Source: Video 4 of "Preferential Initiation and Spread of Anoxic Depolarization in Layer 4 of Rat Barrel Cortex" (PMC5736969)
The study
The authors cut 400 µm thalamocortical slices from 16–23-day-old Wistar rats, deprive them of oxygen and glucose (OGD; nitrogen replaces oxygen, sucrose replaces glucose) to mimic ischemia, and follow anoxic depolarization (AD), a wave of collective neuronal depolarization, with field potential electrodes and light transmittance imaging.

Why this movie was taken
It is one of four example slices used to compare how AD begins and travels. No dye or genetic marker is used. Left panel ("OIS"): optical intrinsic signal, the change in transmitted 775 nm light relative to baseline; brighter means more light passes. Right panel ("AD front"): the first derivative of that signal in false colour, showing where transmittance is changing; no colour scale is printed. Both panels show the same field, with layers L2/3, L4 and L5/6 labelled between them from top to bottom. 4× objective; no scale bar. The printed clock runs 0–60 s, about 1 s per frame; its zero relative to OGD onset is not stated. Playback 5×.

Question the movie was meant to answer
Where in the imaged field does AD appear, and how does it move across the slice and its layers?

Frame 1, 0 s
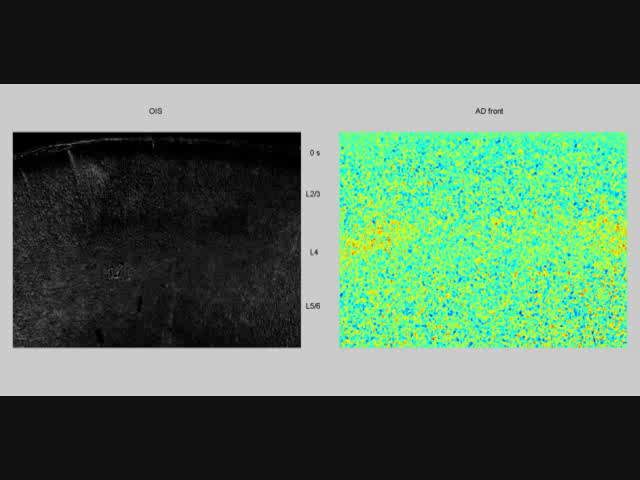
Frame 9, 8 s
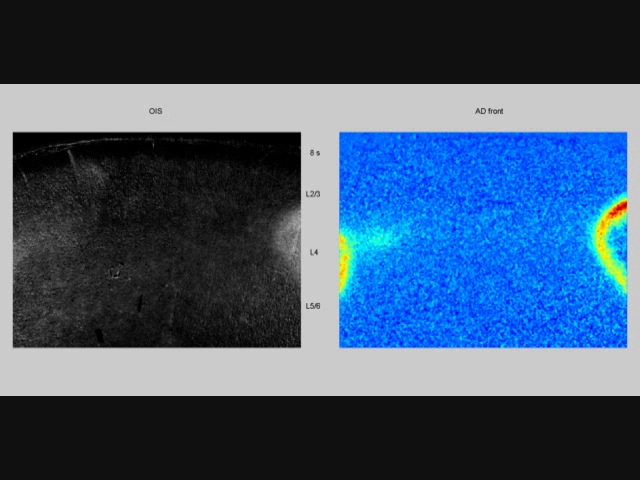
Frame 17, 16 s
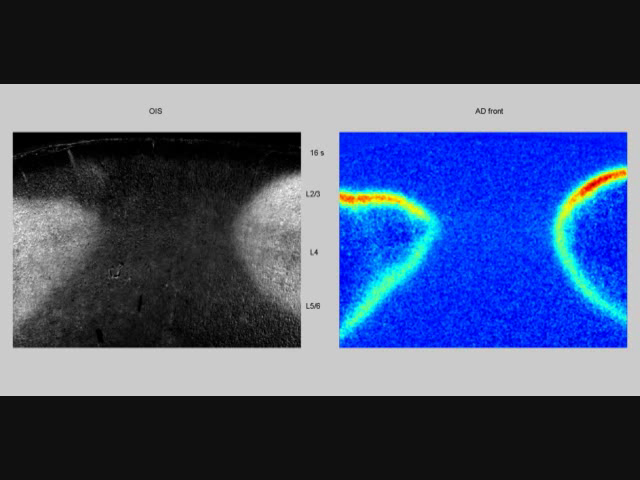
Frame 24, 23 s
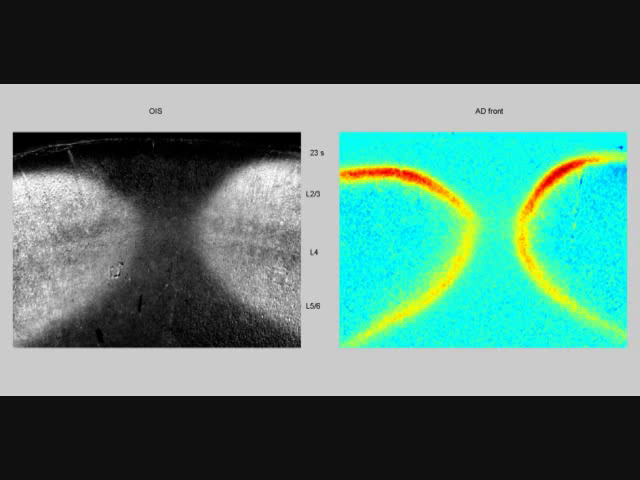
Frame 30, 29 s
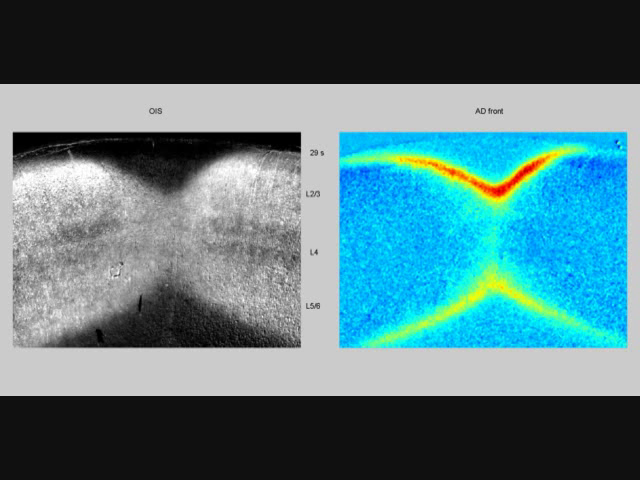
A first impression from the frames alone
AD ignites at a separate focus inside a slowly swelling L4 band, ahead of an approaching front. Seen: a diffuse L4 derivative signal is present from 0 s. It concentrates ahead of the second edge front by 8 s and becomes a small closed ring by about 10 s, which then merges with the edge front. A simple travelling wave would not leave less-changed tissue behind its leading point. Inference: upper L4 cells reached threshold locally, perhaps helped by K+ already raised in L4 or by K+ diffusing from the nearby front. A local patch could behave as a barrel-sized unit, but no barrels are identified.

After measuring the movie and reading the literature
A possible second ignition point in layer 4
In an oxygen-starved slice of rat cortex, a small layer 4 spot just ahead of an incoming wave brightens fastest about a second before the tissue between them; this looks like a separate ignition, but a lopsided single wave is not excluded because the lead nearly disappears under a plain brightness threshold.

Anoxic depolarization is usually pictured as a wave that starts somewhere and sweeps on. Here two waves enter from the left and right edges, and the first reader saw a small ring just ahead of the left one and proposed separate ignition in layer 4.

First, what cannot be shown: no electrode, potassium probe or barrel stain is at this spot, and an optical test came out against a strong reading. With a fixed brightness criterion the patch leads its surroundings by only 0-0.26 s, and with the early ramp removed by 0.02-0.21 s. A simulated front forced to be continuous in brightness still reproduces the ring's timing minimum (0.94 s), so that minimum alone cannot exclude one wave crossing an unusual patch.

The ring itself is real, at 1 of the 2 edge fronts. It follows a weak layer 4 band and a blob, and has a quiet centre by frames 12-13, touching the front throughout. Pixels in a patch about 200 by 110 um rise fastest 0.95 s before the lowest bridge to the edge front, stable to noise. The start of the upstroke gives 1.1 s, and fits that ignore brightness scale and a linear ramp give 0.57-0.94 s. A slope bump precedes the front in frames 8-9. One wave would need about 13 mm/min to reach the patch, then slow to 2.7; the paper gives 1.7. I put local ignition at 0.55, a continuous fast tongue at 0.3, and a wave from another depth at 0.13.

Of five other movies, two show a robust near-front second minimum (Videos 1 and 5), one a fragile one (Video 3, zero at 4 of 12 settings), and two none (Videos 2 and 7). Only Video 5 stays clear under fixed brightness as well. I claim nothing about the paper's other slices.

The band is also there: 2.4-3.3 gray/s at the patch against at most 1 in central layer 4. Swelling, potassium or a barrel as its cause is untested, and the DIC picture resolves no barrel there.

The nearest known paper is the source. It reports initiation in one or several layer 4 barrels, and Figure 3D plots this ring at 7'49", but the text classes the slice as igniting outside the window on both sides. All six figures were viewed. What is left as new is modest: a measured, and not yet decisive, inner timing minimum in a slice classed otherwise. Paired electrodes and barrel staining would settle it.

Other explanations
1) One continuous wave running fast along L4, whose tip looks like a ring because the patch has a smaller and earlier-saturating brightening. About 0.3. For: fixed-brightness and ramp-subtracted maps, low patch amplitude, brightness-continuous simulation giving 0.94 s. Against: template fit free of gain and linear ramp 0.57-0.94 s; slope bump at frames 8-9; implied 13 mm/min.
2) A wave arriving from another depth of the 400 um slice. About 0.13; untestable in a transmitted-light projection.
3) Potassium from the approaching front sets off the patch (a helper of ignition, not exclusive). Compatible with a ramp strongest toward the left edge; no potassium measured.
4) Display artefact or noise. <0.02: found in the gray panel, negligible saturation or clipping, stable under resampling.

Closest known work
PMC5736969 (source, opened): the nearest known. Same slice and figure, ring plotted, multi-barrel L4 initiation reported. Left as new: a measured second timing minimum inside a slice classed as igniting only outside the window, with its limits.
PMC8094470 (opened, keyword passages): OGD foci in parietal/temporal cortex of rat slices; no L4 focus ahead of a front in the passages read.
PMC6305551 (opened, keyword passages): same group and preparation, tissue swelling; no second foci in the passages read.
PMC10034194 (opened, keyword passages): neonatal aSD; none in the passages read.
PMC13607438 (not opened, abstract opening): multifocal SD from seizures in vivo.
PMC3430631 (not opened, abstract opening): spectral optical signals of hypoxic SD.

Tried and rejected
Simulated continuous front aligned on steepest rise: not decisive, superseded by the brightness-aligned version, which went against a strong reading. Fixed brightness, fixed slope and ramp-subtracted onset: little or no minimum, kept as counter-evidence. Colour panel inverted to values: autoscaled per frame, weak bump. Dark end-state patches as barrels: overlap by eye only, not used. Spurious minima outside tissue and at cuts in Videos 5 and 7 ignored. The cropped Video 7 test found no minimum because its focus is the earliest point in the crop; the full field shows it. Literature searches found no direct match.

